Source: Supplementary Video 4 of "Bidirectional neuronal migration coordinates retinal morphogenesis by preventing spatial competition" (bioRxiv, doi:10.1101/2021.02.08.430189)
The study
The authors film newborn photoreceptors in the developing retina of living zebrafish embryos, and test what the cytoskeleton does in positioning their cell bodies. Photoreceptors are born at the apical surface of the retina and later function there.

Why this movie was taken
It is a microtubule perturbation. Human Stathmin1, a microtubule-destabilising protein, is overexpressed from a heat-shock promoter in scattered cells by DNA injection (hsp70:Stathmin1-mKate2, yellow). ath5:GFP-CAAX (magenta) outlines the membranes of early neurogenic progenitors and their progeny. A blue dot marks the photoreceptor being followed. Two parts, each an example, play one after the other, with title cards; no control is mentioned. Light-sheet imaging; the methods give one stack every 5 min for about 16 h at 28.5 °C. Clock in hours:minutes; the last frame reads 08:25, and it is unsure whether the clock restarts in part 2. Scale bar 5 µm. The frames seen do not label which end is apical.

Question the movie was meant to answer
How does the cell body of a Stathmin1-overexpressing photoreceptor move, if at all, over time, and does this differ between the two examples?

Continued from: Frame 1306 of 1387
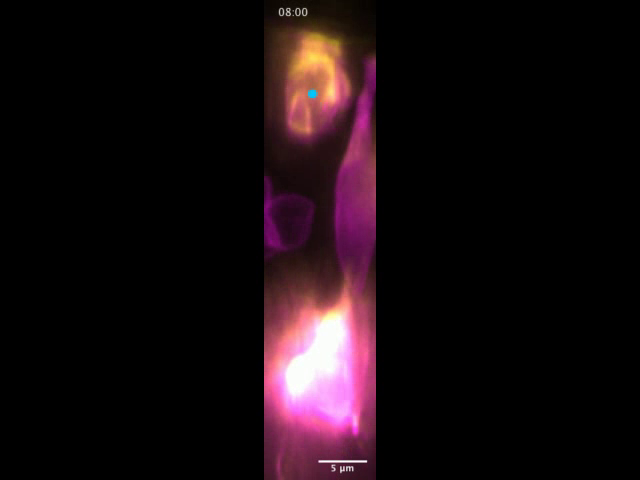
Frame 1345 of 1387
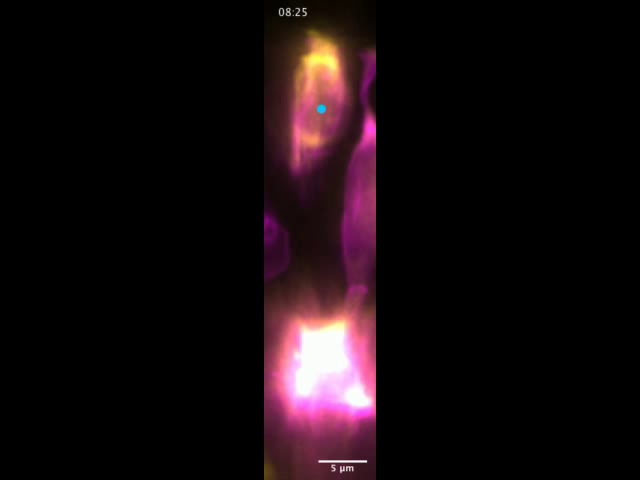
The marked photoreceptor ends the recording still at the presumed apical surface, repolarising in shape but not committing to another basal run. From its rounded state at 08:00, the body becomes tilted and elongated by 08:05–08:10, sinks about 1.5–2 µm, slips back slightly at 08:15, then settles about 1.5 µm basal of its start. Stathmin1-mKate2-rich cytoplasm gathers into an apical cap above the nucleus-like interior, and a short spike appears at one basal corner by 08:25. Similar reshaping preceded the second descent, but the clock stops too early to tell whether one follows.

The probable sister stays basal and angular, with Stathmin1-mKate2 redistributing between its apical side and a basal corner. The low-Stathmin1 neighbour keeps its spindle shape.

Across the two examples, one cell body never translocates and the other moves far but cannot hold a direction. Both fit impaired microtubule guidance with contractility persisting, perhaps differing in dose or timing; without a control or microtubule label, stress cannot be excluded.

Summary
Newborn photoreceptors must move their cell bodies along the retina's apico-basal axis, and excess Stathmin1 should weaken the microtubules that could guide this. In part 1 (00:00–05:05) a rounded progenitor probably divided by about 00:05. The marked daughter stayed at the presumed apical surface, cycling between lobed and smooth outlines. Its elongations at 00:50 and 03:55 both sprang back. Its probable sister slid out from 01:40, moved about 13 µm basally between 01:55 and 02:30, slipped back 3–4 µm around 02:45–02:55, advanced again, then lost its apical process by 03:45.

In part 2 (00:00–08:25) the marked cell, attached apically and with a basal process, descended 17 µm by 01:05 and about 25 µm by 01:15. It then swung back and forth by 5–13 µm at a time, returned apically by about 03:30, began a second, much shallower descent from about 05:05 to 06:05, and drifted back by 08:00. Its probable sister also reversed repeatedly before staying basal.

Both cells' cortices stayed active, so force generation probably persists, most likely through actomyosin, while its direction fails. Neither microtubules nor myosin were imaged here.

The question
The movie answers the descriptive question clearly for these two cells. In part 1 (frames 40–499) the cell body changes shape but makes no sustained basal movement, its excursions staying within about 4 µm. In part 2 (frames 586–1345) it descends 17 µm (frame 685) and then 25 µm (frame 700), reverses several times (to frame 856), returns to the presumed apical surface (frames 862–901), then makes a partial second descent and return (frames 1045–1306). So the examples differ: one never translocates, the other moves without holding a direction. Three unperturbed photoreceptors in the study's companion recordings descended 16–36 µm with back-slips of under 2 µm before returning, so both behaviours depart from normal.

Why they differ is answered only partly. Dose or timing of microtubule loss could explain it, but these recordings carry no matched control, microtubule label or sample size, and stress remains possible.

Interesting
First, the probable sister in part 1 translocates basally despite expressing Stathmin1. If it is a ganglion cell, this need not mean microtubule independence: ganglion cell translocation normally uses stabilised microtubules and a basal attachment, but can switch to a multipolar mode when either is impaired (PMC5767219). The sister's later loss of its process and its rounded, spiky shapes would fit that switch. The movement is clear, the identity moderately likely. Tests: an atoh7/ath5 lineage trace with photoreceptor and ganglion-cell markers, plus a microtubule reporter in both sisters.

Second, the part 2 cell runs equally fast both ways, about 1 µm/min in its quickest basal and apical bouts, against an average of 0.3 µm/min in its first descent. Motility is therefore intact in both directions and what fails is persistence. Control photoreceptors also return apically in leaps, and in a companion recording they remain spread below the surface under blebbistatin or Rockout while controls compact into a layer, which favours myosin for the apical runs. What drives the basal bouts is open. I am fairly sure of the speeds, less of the cause, and the crowded stretches at 02:20–02:35 and 03:15–03:25 rely on the authors' tracking. Tests: laser-cutting the apical or basal process, and imaging myosin in Stathmin1 cells.

Third, cells become repeatedly lobed and then recover, so the blebbing is not simply terminal. Microtubule loss might release GEF-H1 and raise Rho activity, as in cultured cells (PMC7399486), though stress could do the same. I am sure of the shape changes, tentative about the cause. Tests: a Rho sensor, ROCK inhibition, and a tubulin-binding-deficient Stathmin1.

